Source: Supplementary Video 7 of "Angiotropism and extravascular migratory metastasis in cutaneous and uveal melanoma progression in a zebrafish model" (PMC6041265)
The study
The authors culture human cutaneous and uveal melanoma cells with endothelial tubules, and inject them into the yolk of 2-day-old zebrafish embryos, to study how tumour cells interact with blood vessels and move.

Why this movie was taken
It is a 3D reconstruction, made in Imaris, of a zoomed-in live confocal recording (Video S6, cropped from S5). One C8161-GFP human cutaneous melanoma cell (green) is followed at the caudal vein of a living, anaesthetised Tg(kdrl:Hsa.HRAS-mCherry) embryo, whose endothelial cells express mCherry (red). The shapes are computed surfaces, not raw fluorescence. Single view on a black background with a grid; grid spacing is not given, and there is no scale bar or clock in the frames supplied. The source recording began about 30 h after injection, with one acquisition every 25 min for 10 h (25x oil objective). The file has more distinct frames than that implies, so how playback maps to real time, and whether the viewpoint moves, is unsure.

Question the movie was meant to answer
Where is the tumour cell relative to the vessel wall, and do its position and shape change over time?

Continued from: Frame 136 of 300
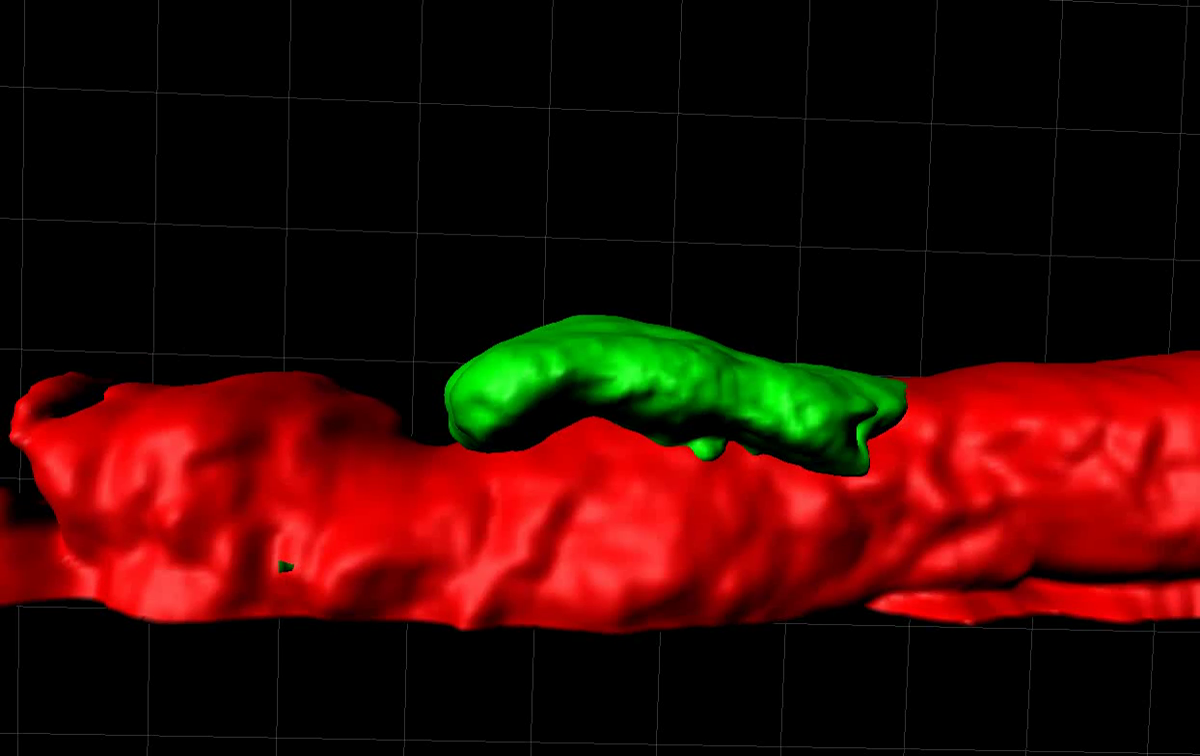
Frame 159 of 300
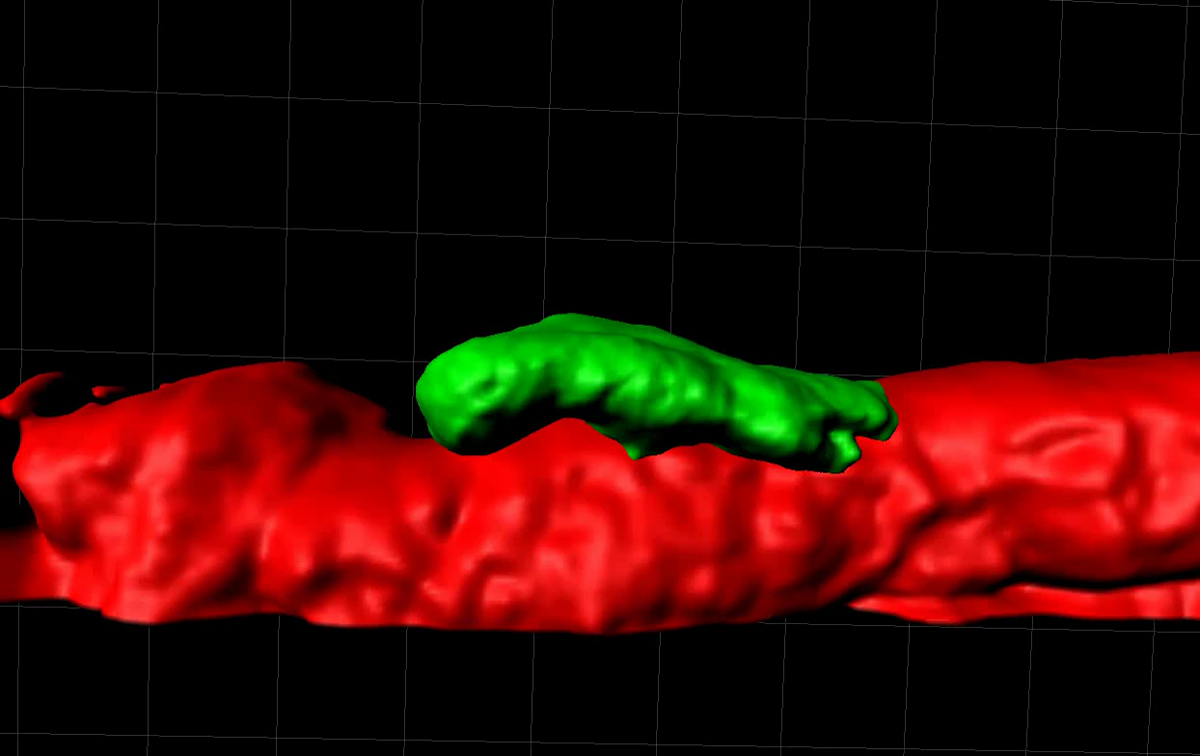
The melanoma cell lengthens slightly as its underside contact turns over again, still without clear crawling. The rounded bead is gone, and a pointed foot now touches the wall closer to the arch, far beyond where wall movement would have carried the bead. Short-lived actin-driven protrusions probably keep probing the endothelium and letting go, although the rising wall could reveal and hide parts of one irregular base.

The rounded end advances only slightly more than the wall bulge beneath it, while the notched end lags behind both bulge and branch. The cell therefore probably stretches because that end holds on as the wall shifts, more than because a front pushes forward. Its foot narrows beside the stub, perhaps as local adhesion is lost.

The distant endothelial rim breaks into fragments, most likely mCherry near threshold. The GFP-positive speck lasted only one acquisition, and its faint streak is gone from the source fluorescence too, which favours a short-lived process or passing fragment over a settled cell. The changes fall in two steps, probably two acquisitions.

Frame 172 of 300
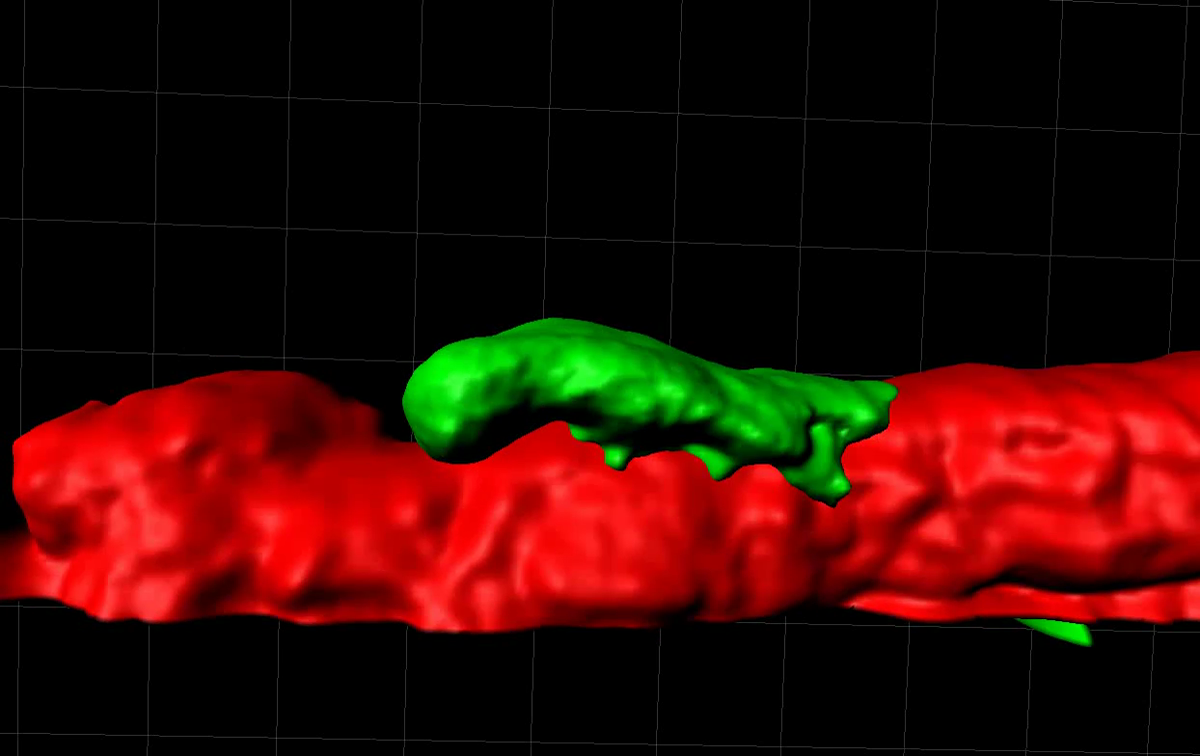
The melanoma cell multiplies its visible contacts with the vein wall instead of moving forward. The foot at the notched end reaches farther down the vessel side and ends in small points, and a second pointed foot shows along the underside. The earlier one persists, shifting about as far as the wall bulge, so it probably stays attached as the wall moves. Actin-driven protrusions are probably probing the endothelium here. The feet sit in dips of a newly scalloped wall outline, but they are not just an old base uncovered: the source GFP also sends a longer foot across the vein's side than one acquisition earlier. Whether they indent the endothelium is unclear.

The rounded end also shifts with the bulge, while the notched end and branch tip barely move. The cell therefore lengthens slightly, which again fits stretching between anchored ends.

A separate GFP-positive fragment appears at the reconstruction's edge on the vein's dorsal, plexus side, near the branch. It is probably the cut edge of a neighbouring round melanoma cell that the source recording shows there. The distant rim fragments vanish, consistent with mCherry near threshold. All this falls in one step, probably one acquisition.

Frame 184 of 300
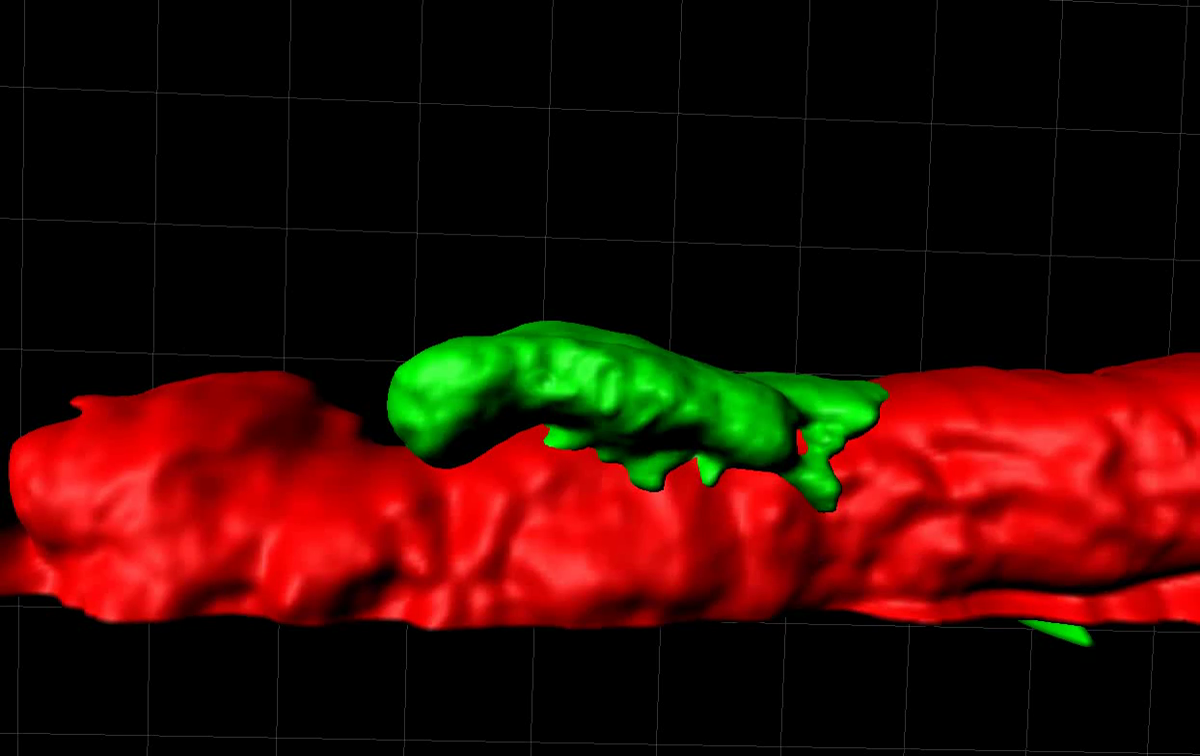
The melanoma cell keeps reworking its contacts while it stays on the vein wall. The foot nearest the bulge shrinks to a low ledge, and a broader foot appears between it and its neighbour. That neighbour narrows but moves with the wall, so it probably stays attached. The fringe of fine processes also grows in the source GFP, so a changing mCherry surface is not the whole explanation; individual adhesions probably last one to a few acquisitions.

At the notched end, the main body rounds up and pulls away from the stub and foot, opening a small window through which the endothelium shows. Cortical contraction probably draws the body in while the thinner arm keeps its grip, like a trailing edge that has not let go. The rounded end moves no farther than the bulge and the notched end moves less, so the cell again stretches slightly without net crawling.

The GFP-positive fragment on the vein's plexus side persists in place, as expected for the edge of a neighbouring tumour cell. This is again one step, probably one acquisition.

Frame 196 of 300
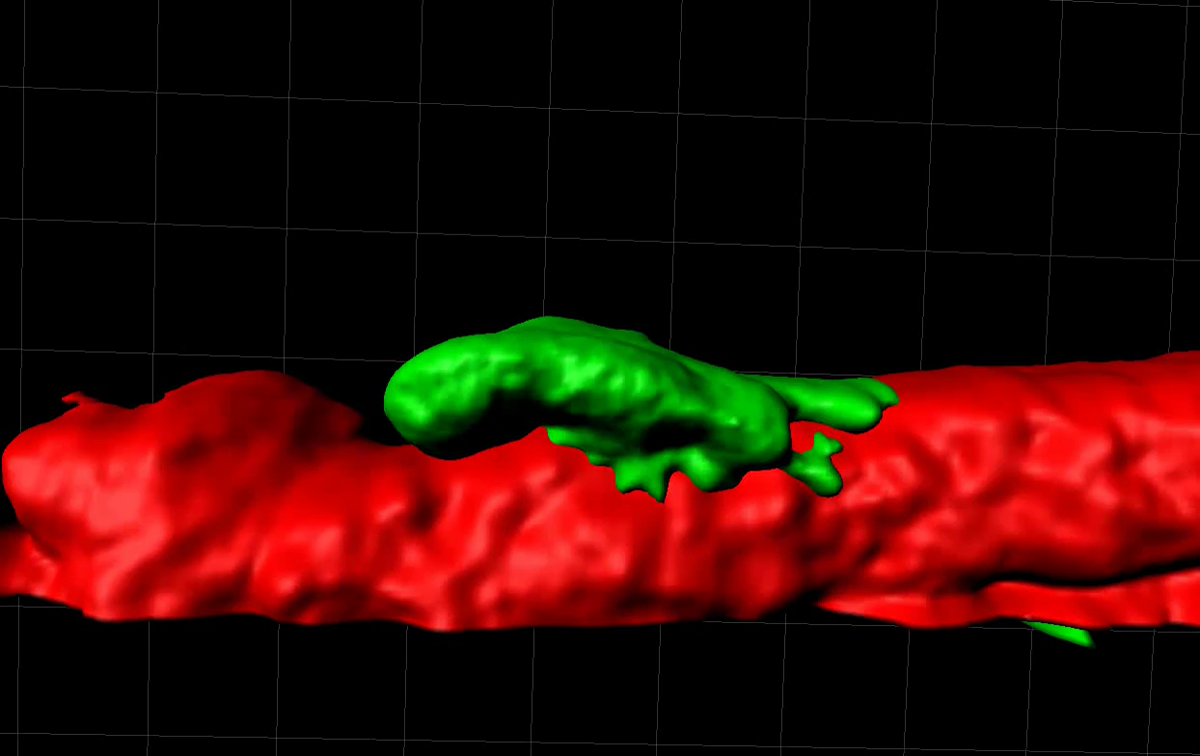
The melanoma cell breaks the bridge between two contacts at its notched end while keeping both on the vein wall. The strand that joined the upper arm to the lower foot is gone, leaving a small forked remnant on the foot, which now appears to connect to the main body instead. Local contraction or loss of adhesion probably severed or withdrew that strand, although part of it may simply have fallen below the surface threshold.

The arm reaches slightly farther along the vessel and forks at its tip, while the rounded end edges the other way and the bulge barely moves. The cell therefore lengthens a little at both ends, which weakens my reading of the notched end as a trailing edge: it can extend as well as hold on.

Beneath the body, separate feet become a broader, scalloped base, so contacts are still turning over. The source GFP also shows a hair-thin process from mid-body across the side of the vein, too faint for the surface to include. The neighbouring cell's GFP-positive edge persists on the plexus side. This is one step, then a hold, again probably one acquisition.

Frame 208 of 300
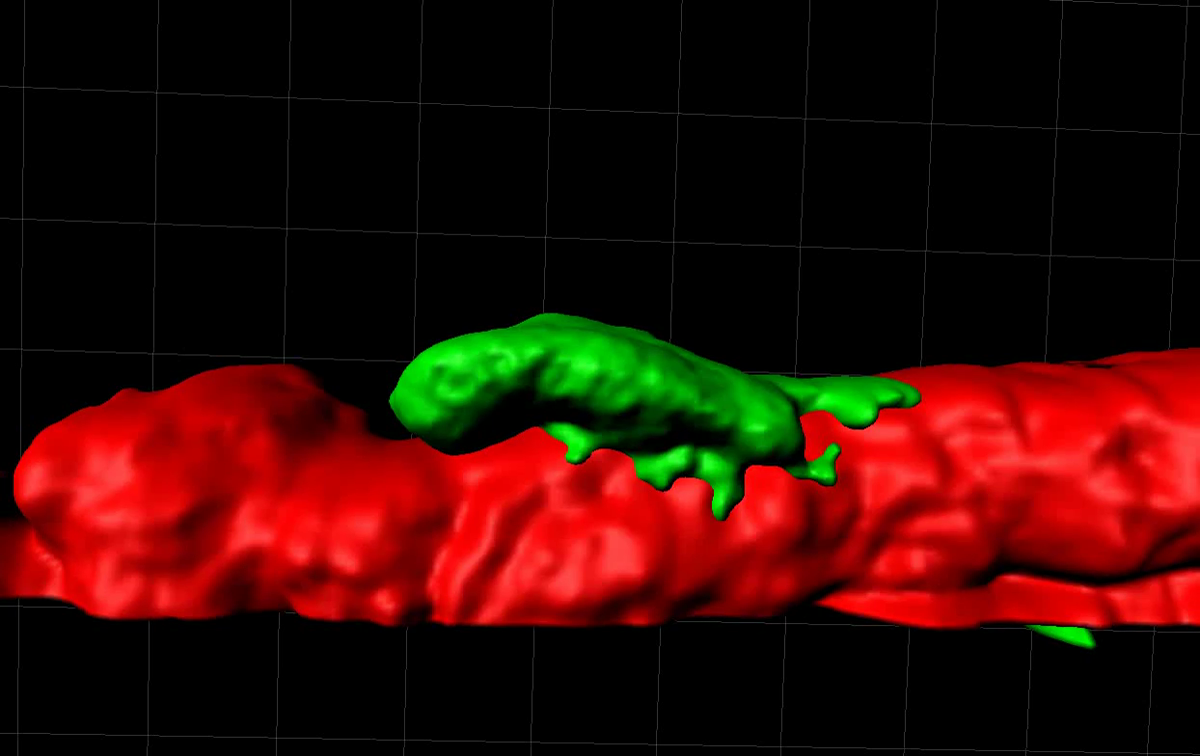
The melanoma cell extends its upper arm along the vein for a second interval, making that end a possible front. The arm tip advances while the nearby branch and the bulge beneath the arch barely move, so tissue drift does not readily explain the gain. Actin-driven protrusion is the likely cause. The main body's edge and the rounded end shift slightly the same way, but by less, so the cell mostly lengthens; sustained crawling is still unproven.

The scalloped base separates into distinct feet, one reaching farther down the vein's side as a knobbed process, while the forked foot thins but holds its place. Contacts are probably gripping and releasing independently. The knobbed process is also present in the source GFP, so it is a real extension and not just a base exposed by the reshaped mCherry surface.

The endothelium's relief changes widely, and the spur at the vein's far end disappears, perhaps through wall deformation or signal near threshold. The GFP-positive fragment stays put. This is one step, then a hold, probably one acquisition.

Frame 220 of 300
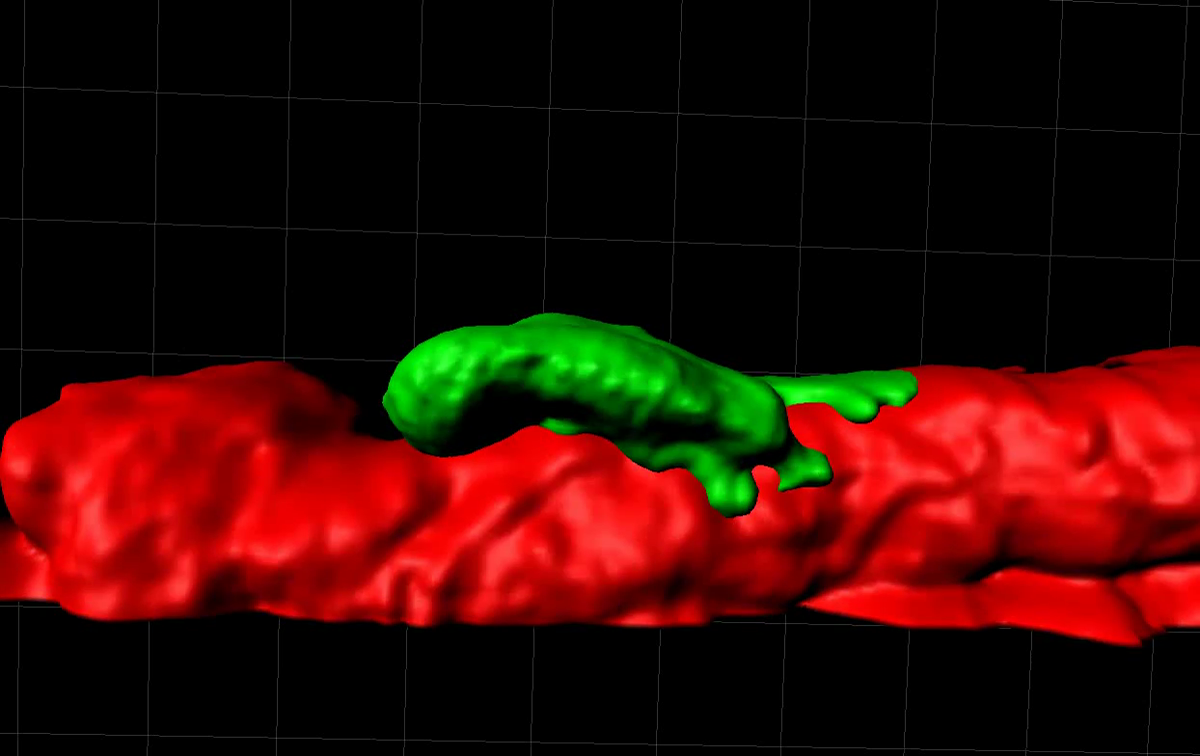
The melanoma cell is consolidating its contacts toward the arm end, keeping two stout feet there in place of many fine ones. The knobbed process thickens to a blunt foot, and the forked foot loses its prongs and broadens where it joins the body. Nearer the bulge, the small feet disappear except for a low ledge. Persistent adhesions are probably being reinforced, but the weaker ones are not all withdrawn: a faint GFP fringe still runs under the body in the source fluorescence, so the smoother endothelial edge probably covers some of them.

The upper arm stops advancing and thins, which weakens the case for a sustained front. The body's edge beside it draws back in the same direction as the nearby branch and the vein's far end, while the bulge barely moves. The arm tip therefore probably holds its grip as the wall deforms unevenly, without clear crawling.

The GFP-positive fragment vanishes as the endothelial surface extends over its position. The neighbouring cell it probably belongs to also draws back from this region in the source recording without being lost. One step, then a hold, again suggests one acquisition.

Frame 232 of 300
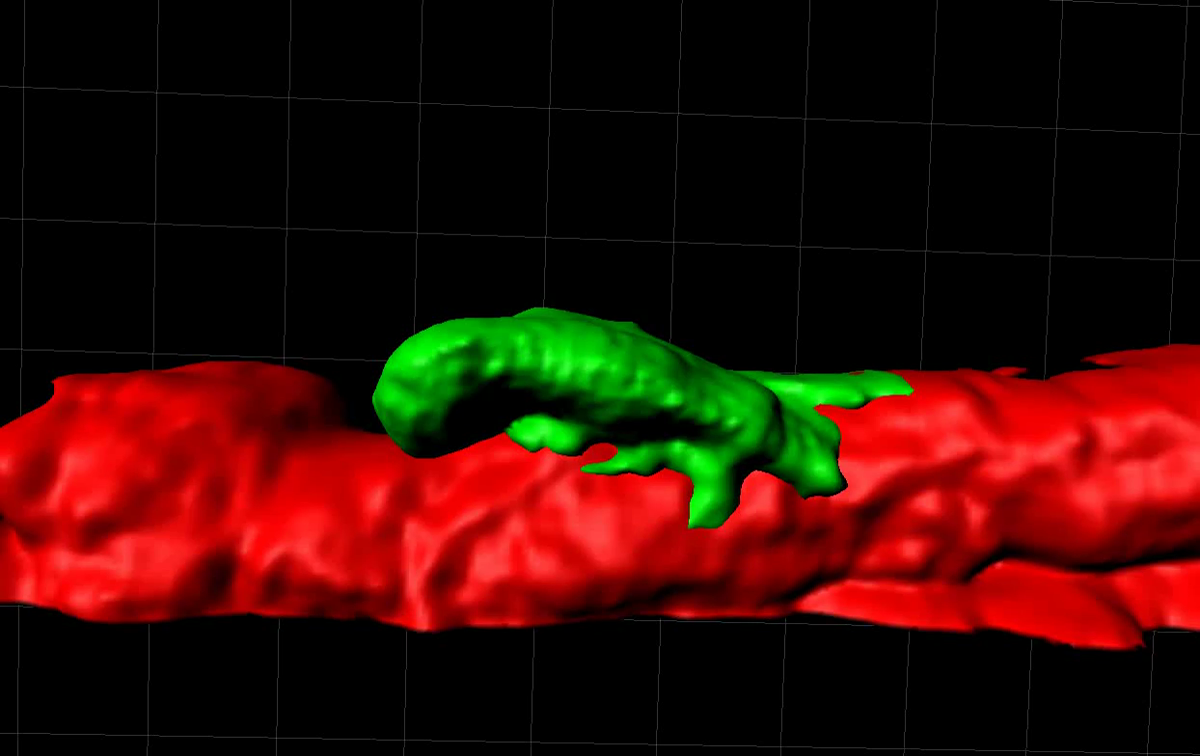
The melanoma cell spreads more contacts over the vein wall, so the consolidation I proposed last time did not last. The end foot broadens into a sheet joined to the body and now reaches close to the base of the upper arm, while the stout foot lengthens down the vessel side. The two splay in opposite directions although the nearby branch barely moves, so drift alone does not explain it; actin-driven spreading is likely, and the source GFP shows the same broad foot over the vein.

Under the arch, the low ledge becomes a lobed foot and a pointed process reappears beside the stout foot. The lower endothelial edge there may expose parts of the fringe that was covered rather than withdrawn last interval.

The rounded end shifts about as far as the neighbouring wall hump, while the arm tip nearly holds its place. The cell therefore stretches slightly between anchored ends, and is now about a sixth longer than at the start, still without clear crawling. One step, then a hold, again suggests one acquisition.

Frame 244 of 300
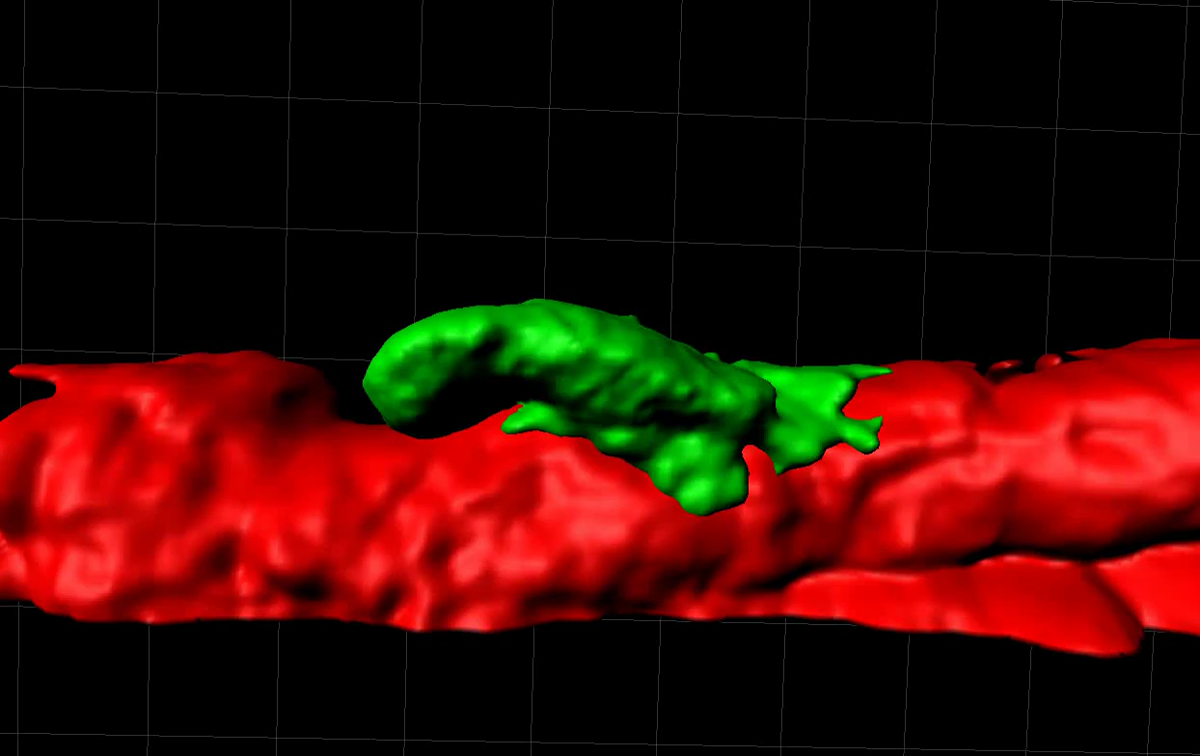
The melanoma cell is merging slender contacts into broader ones on the vein wall. At the notched end, the upper arm and end foot now form one sheet that forks along the vessel: its lower prong advances past the old foot while the upper tip draws back. Because the nearby branch barely moves, drift does not explain these opposite movements. Actin probably fills in the sheet between existing contacts as weaker edges retract.

Under the body, the stout foot widens into a lobed pad continuous with the underside, and the separate pointed process is absorbed. A narrow strip of endothelium shows between pad and sheet. The source GFP has a notch at the same place, so this is probably wall left uncovered between two processes; the wall need not be wrapping around them.

The rounded end moves about as far as the neighbouring wall hump, so the cell shortens slightly, mainly through the arm tip's withdrawal, and the stretching does not continue. Local spreading is clear; crawling is not. Again there is one step, then a hold.

